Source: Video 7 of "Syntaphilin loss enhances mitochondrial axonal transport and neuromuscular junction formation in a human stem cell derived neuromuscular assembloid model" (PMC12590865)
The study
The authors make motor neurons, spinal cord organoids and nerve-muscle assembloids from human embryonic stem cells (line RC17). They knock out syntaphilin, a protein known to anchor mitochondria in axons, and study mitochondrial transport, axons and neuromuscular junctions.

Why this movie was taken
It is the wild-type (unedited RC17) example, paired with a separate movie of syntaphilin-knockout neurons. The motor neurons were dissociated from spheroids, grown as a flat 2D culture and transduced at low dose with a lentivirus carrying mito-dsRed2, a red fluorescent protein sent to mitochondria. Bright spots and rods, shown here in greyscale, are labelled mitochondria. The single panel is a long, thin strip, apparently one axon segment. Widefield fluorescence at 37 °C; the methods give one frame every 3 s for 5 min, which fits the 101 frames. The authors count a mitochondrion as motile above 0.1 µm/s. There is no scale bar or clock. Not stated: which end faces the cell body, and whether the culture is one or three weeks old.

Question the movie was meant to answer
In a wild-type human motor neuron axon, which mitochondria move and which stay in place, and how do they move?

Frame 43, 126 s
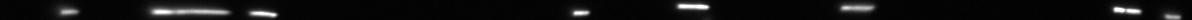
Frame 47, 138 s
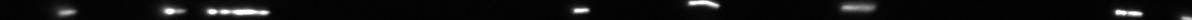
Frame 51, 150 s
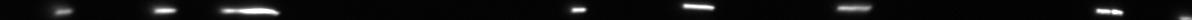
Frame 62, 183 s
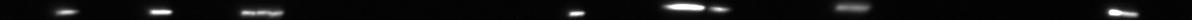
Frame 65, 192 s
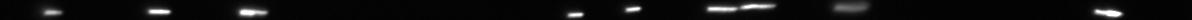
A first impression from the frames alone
The long newcomer seems to drag several parked rods after it; short travellers crossing the same places do not. Seen: after the newcomer crosses, the first inner rod shifts after it by nearly its own length (126-144 s) and is back by 153 s. The long rod follows it at 186-195 s. The dim rod follows, gathers into a compact body by about 213-216 s, and is back in place and length by 222 s. The kinked rod is drawn out the same way from 153 s. Short travellers crossing the long and dim rods at 24-48 s leave both in place. The endmost rod and the isolated short parked mitochondrion do not follow the newcomer. Inference: a long mitochondrion may couple briefly to those it passes, through outer-membrane contacts, shared microtubules or a tight axon bore, and the parked ones return because their anchors are elastic. Parking would then be load-dependent. There is only one long traveller, and some partners could have exchanged identity.

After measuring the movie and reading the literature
Passing mitochondrion tugs some parked ones, which recoil
In one human motor-neuron axon, a long mitochondrion slowed as it left two of the seven parked bodies it crossed and each of those two moved briefly after it and went back within seconds; the cause is untested, and a short traveller did the same at another rod.

Nothing in these movies can fix mitochondrial identity, show direct contact or generalise beyond one wild-type axon. Within that limit, part of the observation is real.

A long mitochondrion enters at frame 37 and leaves by frame 79, crossing seven parked bodies. Two respond clearly. The first inner rod moves about 18 px, most of its length, after the newcomer at frames 44-50 and is back by frame 52. It has half the newcomer's mass, so they did not swap, and it makes no other excursion of that size. The dim rod is compressed towards the departing newcomer, from about 33 to 18 px at constant mass, then relaxes in two frames; in 85 frames away from encounters it strays at most 3.4 px. In both cases the newcomer itself slows from 35-45 px per frame to 16 or less.

The other five do not support the claim. Three do not move after it. The long rod shifts, but it matches the newcomer in size and mass and may have exchanged places; it returns about ten frames later, alone. The kinked rod first moves towards the newcomer and merges; a fragment was left, or partners were exchanged.

The contrast with short travellers fails. The kinked rod follows a departing short traveller by about 12 px at frames 7-10 and springs back. One of eight separable short encounters did this, against two of seven for the newcomer: no detectable difference. The endmost rod also moved about 10 px with nothing near it, so some coincidence is possible. In the knockout, a fast long traveller displaced none of three parked bodies, though it seems to have carried a small mitochondrion about 100 px.

What is seen is occasional, reversible displacement during passage. The cause is inferred: brief contact or fusion-fission, or a shared microtubule or ER tubule. A dark gap between rod 2 and the newcomer while the rod is still displaced keeps the second option open. Load-dependent parking is not supported.

The source paper reports percent moving and speed, with a macro that averages each track. The nearest work opened shows stationary and moving axonal mitochondria joining and separating as they pass in fly motor axons. What remains is towing and recoil of the parked partner, which I did not find in ten searches. Two clear events in one saturated, 3-s movie are a lead: photoactivating single mitochondria with an ER or microtubule label would decide it.

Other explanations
1. Indirect coupling through a shared microtubule, ER tubule or tight bore: about 0.3. For: dark gap while rod 2 is displaced; dim rod and newcomer round up together although separated. Against: neighbouring parked bodies are unmoved. Not separable from direct contact with this label.
2. Coincident spontaneous movement: about 0.2. For: endmost rod at frames 61-62; long rod at 77-79 and its 45-50 px drift over frames 1-30. Against: the single large excursion of rod 2 and of the dim rod each falls in the newcomer's passage.
3. Identity exchange or overlap: about 0.7 as a contributor at the long and kinked rods; under 0.05 for rod 2; about 0.1 for the dim rod (masses similar, ~300 and ~340, but both bodies separately visible from frame 71).
4. Drift, focus, repeated frames: rejected; isolated short body steady to about 1 px, no repeated frames.
5. Length or load dependence: about 0.1; 2/7 against 1/8 is no difference, and only one long wild-type traveller exists.

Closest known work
Nearest: PMC4705540 (opened in passages), Drosophila larval motor axons. 27 of 35 fusion/fission events were between stationary and moving mitochondria; recovery of bleached stationary ones 'always coincided with passing' of moving ones. Same: brief joining and size change at passage. Left as new here: reversible displacement or compaction of the parked partner in two events; I did not find it in the passages read.
PMC4798454 (opened): abstract; one in 14 contacts leads to fusion in cultured cortical neurons. Same: most contacts have no lasting effect. Differs: no displacement.
PMC13131547 (opened in part): model of mitochondrial collisions and jamming. Differs: simulation of opposing streams.
PMC6823667 (opened in part): review; stationary cargo as obstacles, axonal drag. Differs: no towing in the passages read.
PMC11318672 (opened in part): mitochondria hitchhike on ER tubules through REEP5-MFN1/2. Differs: the partner is ER.
PMC6245579 (search result only): axon wall and cargo drag.

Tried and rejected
Drift, focus and repeated frames. Swap for rod 2, by mass. Length dependence: counts 2/7 against 1/8, and 0/3 in the knockout. Elastic return of the long rod: returns late and alone. Mass accounting for kinked-rod identity: inconclusive. In the automatic encounter table I discarded the rod-585 value of 17.5 px at frame 74 (wrong body picked), and treated rod-1 frames 76-77 as a length fluctuation and the right-hand and x=140 tracks before merging as unusable; the right-hand body shares its site with moving companions, so its 'no displacement' is the weakest of the three. Tests still needed: photoactivation, faster unsaturated imaging with ER or microtubule label, more axons.

